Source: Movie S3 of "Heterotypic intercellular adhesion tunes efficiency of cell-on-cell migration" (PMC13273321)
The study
The authors ask how adhesion between a migrating cell and the cells it moves across affects migration. Their case is the primordial germ cells of the Drosophila melanogaster embryo, which are carried into the midgut at gastrulation and later have to cross its epithelium (transepithelial migration). They combine live imaging, E-cadherin manipulation and a computer model.

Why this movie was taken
It is part of the basic description of the process, in a live embryo with no E-cadherin manipulation. The embryo carries nos-LifeAct-tdTomato, which labels germ cell membrane and cortex; gut epithelial cells show weaker residual labelling. One grey panel, apparently inverted (dark = signal). Lateral cross-sectional view of the gut at higher magnification, two-photon microscopy, maximum projection of 20 planes 2 µm apart. 13 frames; the printed clock runs from 00:00 to 01:00, read as hours:minutes, so about 5 min per frame. Scale bar 20 µm. The gut lumen and its boundary are not marked in the frames.

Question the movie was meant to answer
How do germ cells behave and change position relative to each other and to the midgut epithelium over this period, and do the epithelial cells visibly change?

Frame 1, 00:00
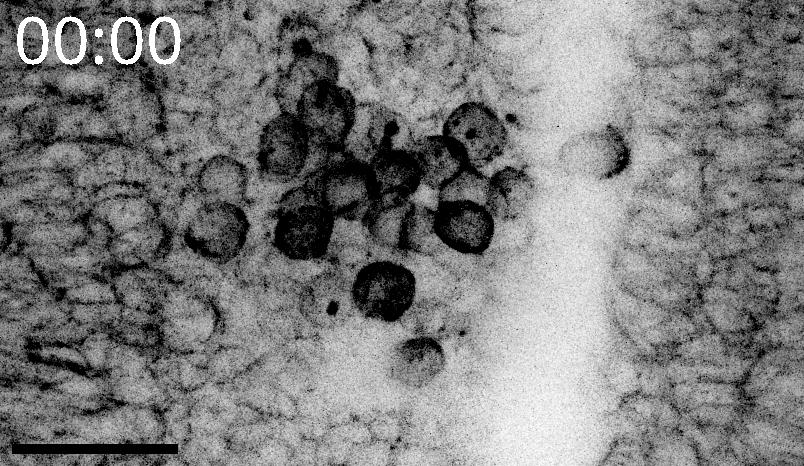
Primordial germ cells lie in a loose cluster among the cells of the posterior midgut region, the starting point for crossing the gut wall. From other work, gastrulation carries them passively into the midgut pocket. There the receptor Tre1 orients them outward, and they pull free with a myosin-rich rear once the midgut epithelium begins its epithelial-to-mesenchymal change; E-cadherin stays on their surface throughout (PMC7479147). Each germ cell must therefore break its grip on its siblings while gaining traction on the epithelium, and this unmanipulated embryo gives the baseline for that exchange.

LifeAct-tdTomato, which binds F-actin, outlines roughly 20 germ cells. Most are rounded and about 7 µm across, and many touch or overlap, although projection through some 40 µm can make stacked cells look joined. A few already sit apart at the cluster's edge, and one lies across the pale gap, with its cortical signal concentrated on the side facing the tissue beyond. That cap and a small knob on a central cell could be early polarity or protrusion, but one frame cannot establish movement. The small dense bodies nearby are probably germ cell fragments.

Residual label outlines many narrow, elongated cells in the tissue on both sides, but neither their junctions nor the lumen boundary can be read. The pale gap could be lumen or yolk, so the tissue beyond it is not certainly midgut wall.

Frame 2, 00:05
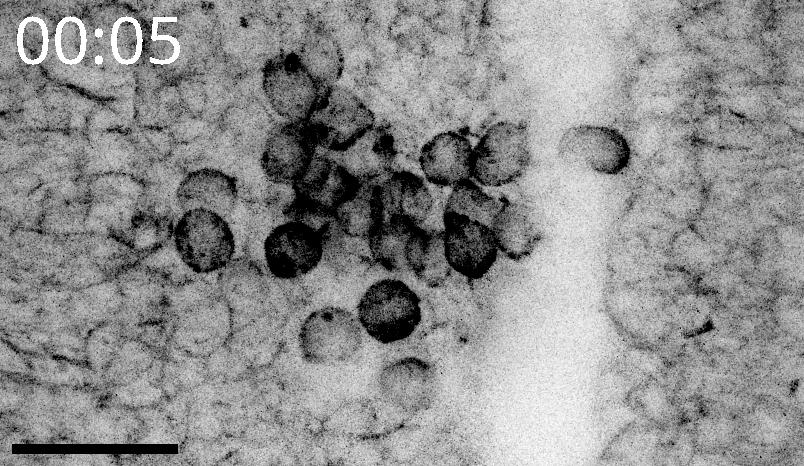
The germ cells are beginning to rearrange and perhaps spread apart, while still mostly touching. Over five minutes, cells on opposite flanks of the cluster shift roughly 2–4 µm outward. The isolated cells below move about 2.5 µm the same way as nearby cluster cells and largely keep their spacing from them, so tissue movement may carry much of this shift; the cell across the gap barely moves. Neighbours still move as pairs, suggesting that some contacts persist.

Cortical F-actin is being redistributed too. The isolated, strongly labelled cell now has a dense cap on the side away from the cluster, and the gap cell keeps its cap, making real polarity more likely. The caps need not mark fronts: in other work, cortical actin flows rearward in migrating germ cells and contractility is strongest at the rear (PMC9473612).

One small body I called a probable fragment now overlies a newly distinct germ cell. It could be cortical actin of that cell, or a separate fragment stacked over it by the projection. The epithelium shows no interpretable change of form, and no crossing is evident.

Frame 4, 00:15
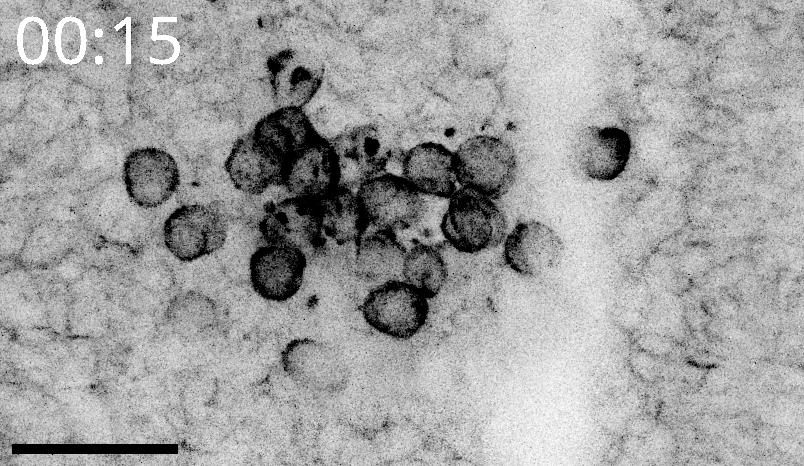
Individual germ cells are now breaking contact and moving independently, though most of the cluster still holds together. In the flanking pair that had moved as one, the outer cell travels about 7 µm in ten minutes while its partner shifts only about 2 µm, opening a gap between them. That difference argues for active migration over shared gut drift. On the opposite flank, a cell detaches from its neighbour and enters the pale gap with cortical F-actin concentrated toward the cluster, as expected if actin gathers at its rear.

Dispersal is not uniform: the strongly labelled isolated cell hardly moves, central cells come down to touch it, and its cap is replaced by a more even rim, so that cap was not stable polarity. The gap cell keeps its cap and shortens in place.

The small body that overlay a lower germ cell now lies clear, about 8 µm from that cell's apparent new position, so it was probably a separate fragment. More dense bodies lie among the central cells, probably blebs or fragments. The residual epithelial label has dropped to about half its starting strength; bleaching or loss of the protein would explain that, and no crossing can be established.

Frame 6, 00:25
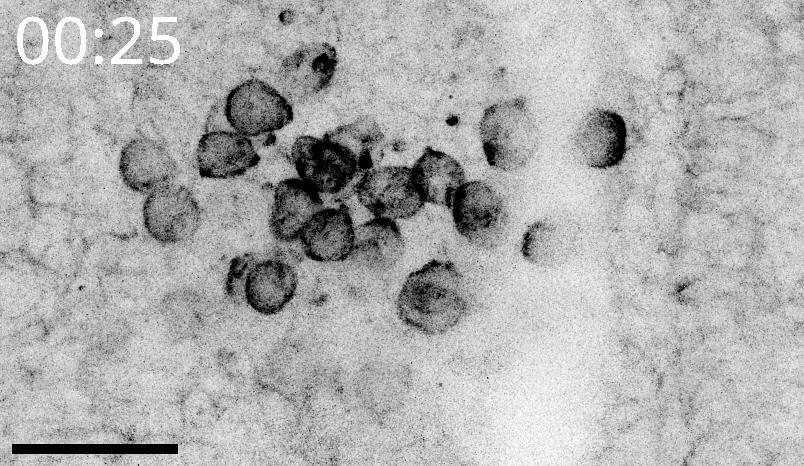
The germ cells are now breaking the cluster into smaller groups, and some contacts reform as others are lost. Two cells on one flank move about 4 µm outward while a former neighbour stays with the core, opening a clear space. Both taper back toward the core with cortical F-actin at that end, as expected of a contractile rear or a contact just released. On the gap side, another cell leaves its neighbour by about 4–5 µm, its actin also toward the cluster.

The separating pair I cited earlier is touching again, so that parting was reversible, and the cell that entered the gap gains little ground. Residual adhesion or simple collision could both rejoin cells.

Central cells slide past one another and become distinct as several dense bodies among them disappear, by bleb retraction, uptake or depth shift. At least two bodies lying clear of any cell persist almost unmoved, which favours shed fragments for those. Outlying cells fade, probably by leaving the imaged depth. Epithelial outlines beyond the gap look more ordered, but changed depth could explain this; crossing remains unproven.

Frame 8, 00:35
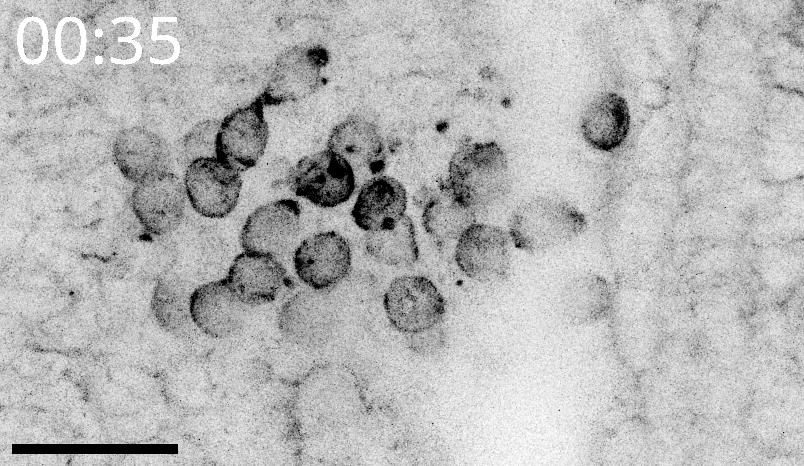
The germ cells are now loosening the core itself, and pale spaces surround central cells that overlapped ten minutes ago. Two core cells move 3–4 µm in different directions, which shared gut drift cannot explain. Several now have nearly complete F-actin rims, while one keeps an actin cap facing its former neighbours. Probably contractile pulling is overcoming the contacts: in other work germ cells separate without a measurable fall in surface E-cadherin (PMC7479147). Cells still touch in pairs and short chains.

The cell that had entered the gap lengthens across it, with actin at both ends, so actin alone does not identify its rear. At the upper flank, two cells taper toward a thin actin-rich bridge that was absent five minutes earlier, although the upper cell had already gathered a dense focus at that end. It could be a stretched residual contact or a new protrusion meeting its neighbour.

Two dense bodies persist throughout, again as expected of fragments. The original gap cell shifts only about 2 µm along the far tissue. A faint cell also appears beside that tissue, but it could have come from another depth; neither cell shows crossing. The far tissue now presents a smoother edge with a row of cells behind it, which remodelling or a depth shift could produce, while its label keeps fading.

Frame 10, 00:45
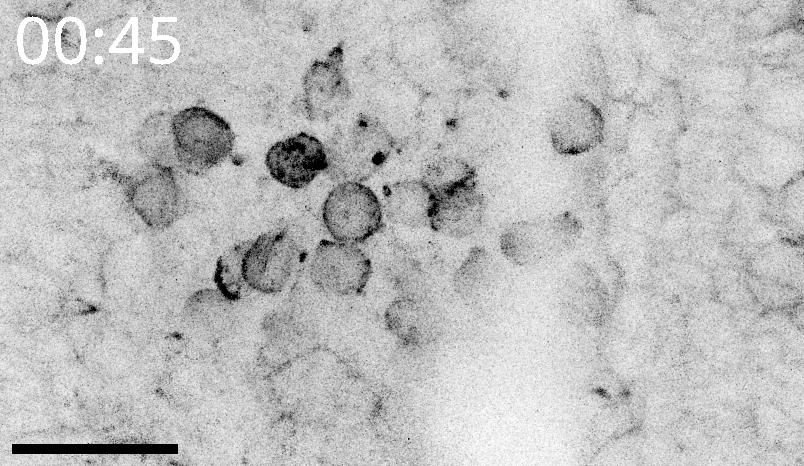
The germ cells are completing some separations, and the cluster now looks more like single cells and short chains. The actin-rich bridge at the upper flank has broken. The upper cell first gathered F-actin into a dense cap facing its former partner, then lost that cap within five minutes as their centres separated from roughly 10 to 16 µm. This favours my stretched-contact reading, with the tether probably retracted into the cortex and disassembled. A core cell likewise loses its small knob for an even rim, while a cell in the lower pair gains a dense outward-facing crescent, so cortical actin reorganises within minutes.

The original gap cell loses its long-lived cap and shifts slightly away from the far tissue, so that cap marked no sustained advance. The stretched gap cell now looks two-lobed and faint; squeezing, or two overlapping cells, could explain it. Fewer germ cells are visible, but migration out of depth and dimming signal are not separable here. Neither crossing nor epithelial remodelling is demonstrated.

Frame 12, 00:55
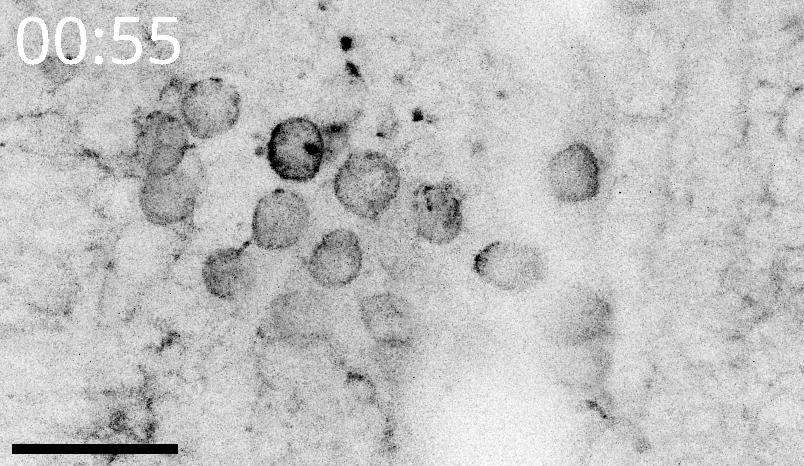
The germ cells are still letting go of each other, but individualising does not carry all of them outward. In the lower pair, overlapping cells draw apart until their centres lie about 9 µm apart, joined only by a thin F-actin-rich strand. This resembles the earlier bridge and the F-actin foci that in other work remain as the last tether between parting germ cells (PMC7479147). Two core cells also part, while three cells on the upper flank stay clustered. Many released cells are round with fairly even cortices, arguing against stable polarity.

The two-lobed gap cell becomes a dim single oval, then, if it is the same cell, shifts about 4 µm back toward the cluster and brightens, with an actin cap on the cluster side. Either the cap is at a new front, or a contractile rear is hauling the cell back; the frames cannot choose. The original gap cell slides about 5–6 µm along the far tissue, perhaps partly by tissue drift, without entering it. The topmost cell's pointed actin tip gives way to separate dense bodies, suggesting shed fragments. The epithelial mesh looks patchier, but fading label or depth could explain that; crossing remains undemonstrated.

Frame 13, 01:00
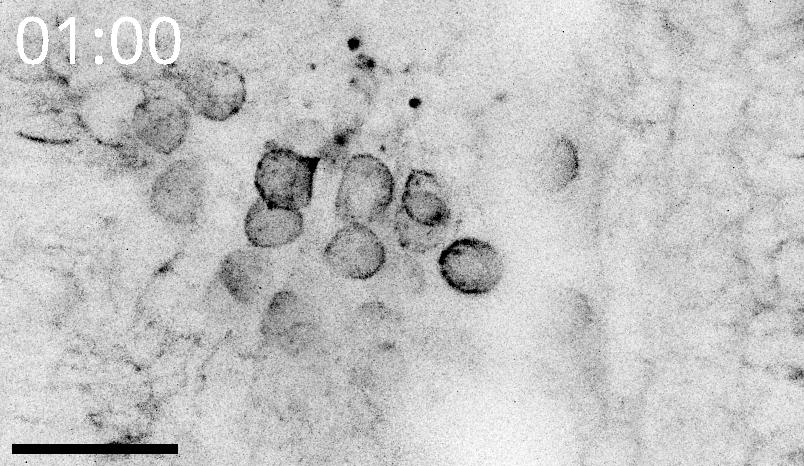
The germ cells regain contacts as readily as they lose them, so individualising remains reversible to the end. The strongly labelled core cell moves about 3–4 µm onto a neighbour; both flatten where they meet. On its far side F-actin gathers into a dense corner pointing back toward a faint cell, probably a trailing rear or stretched contact. Two central cells also meet, one lengthening toward the other. Meanwhile the upper-flank trio loosens, its lower cell clearing the middle one.

The gap cell continues about 4–5 µm back toward the cluster, rounding up with a fuller cortical rim, so it is not heading for the far tissue. The lower pair's tether vanishes though their centres draw closer, so stretching alone did not break it; depth shift may hide it.

The original gap cell fades to an actin crescent facing the tissue, probably leaving the imaged depth. Over the hour, loosening and cortical remodelling are clear and crossing is not demonstrated. Epithelial label has fallen by about three quarters, most of it in the first 25 minutes; that steady decline probably reflects bleaching or loss of residual protein, and a change in epithelial form is not established.

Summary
Drosophila germ cells reach the midgut pocket as a passive cluster. From other work, Tre1 orients them outward and myosin at the rear pulls their contacts apart as the midgut epithelium undergoes its epithelial-to-mesenchymal change and they start to cross it; E-cadherin stays on their surface (PMC7479147). This movie mainly shows the loss of grip on siblings, which may overlap with crossing. At 00:00 roughly 20 rounded germ cells mostly touch or overlap. By 00:15 neighbours move by different amounts, which gut drift alone cannot explain. Between 00:25 and 00:35 the core opens into pairs, chains and single cells, and a thin F-actin bridge links two cells; by 00:45 it has gone and they are apart. Another strand links a separating pair at 00:55. Separation is reversible: cells regain contact at 00:25 and 01:00, and a cell in the pale gap, probably the one that entered it, moves back toward the cluster from 00:55. Cortical F-actin shifts between caps and even rims within minutes. Fewer cells are visible by the end, probably because some left the imaged depth and signal dimmed.

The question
The movie answers this partly. The germ cells individualise unevenly: a crowded cluster (00:00) loosens from 00:15 and becomes spaced cells, pairs and short chains by 00:35–01:00, with contacts lost and remade. They stay mostly round and show no shared lasting direction. Their position relative to the epithelium is not resolved, because the lumen boundary is unmarked and the projection merges about 40 µm of depth. Flank cells move outward and gap cells shift beside the far tissue, but no crossing can be followed. The far tissue may not be midgut wall: in the same study's dorsal view, pale yolk borders the gut and single germ cells lie along it from the start, so the gap could be yolk. The epithelial label falls steadily, by about half at 00:15 and three quarters at 01:00, as it also does in the companion movie; this probably reflects bleaching or loss of residual protein. The far tissue gains a smoother edge backed by a row of cells by 00:35, but a depth shift could produce that, so remodelling is neither shown nor excluded.

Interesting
1. Actin-rich tethers link some separating germ cells (00:35, 00:55), like the contractile foci described before (PMC7479147), yet cells also regain contact afterwards. Retained E-cadherin may let parted cells stick again. Confidence is moderate that the tethers are real links, low about mechanism. Image E-cadherin and myosin II every few seconds, then cut tethers by laser and measure recoil.

2. Actin caps do not reliably predict direction: several vanish within minutes, and the returning gap cell carries its cap on the cluster side (00:55). Polarity may be unstable until a cell gains traction on epithelium, or a contractile rear may have hauled that cell back. Confidence is low to moderate, limited by five-minute sampling and uncertain identity at 00:50. Track cells in 3D with actin and myosin reporters, comparing tre1 mutants and cells touching or clear of epithelium.

3. Dense bodies lie among the germ cells throughout. Several stay compact and clear of cells for ten minutes or more, and a tip gives way to separate bodies by 00:55. Other work saw F-actin foci snap off and remain in the gut cavity (PMC7479147), so shed fragments are likely, though debris from dying cells or blebs may be mixed in. Confidence is moderate for fragments, low for their cause. Combine membrane, nuclear and caspase reporters, and photoconvert single cells to trace the bodies' origin and any uptake by neighbours.

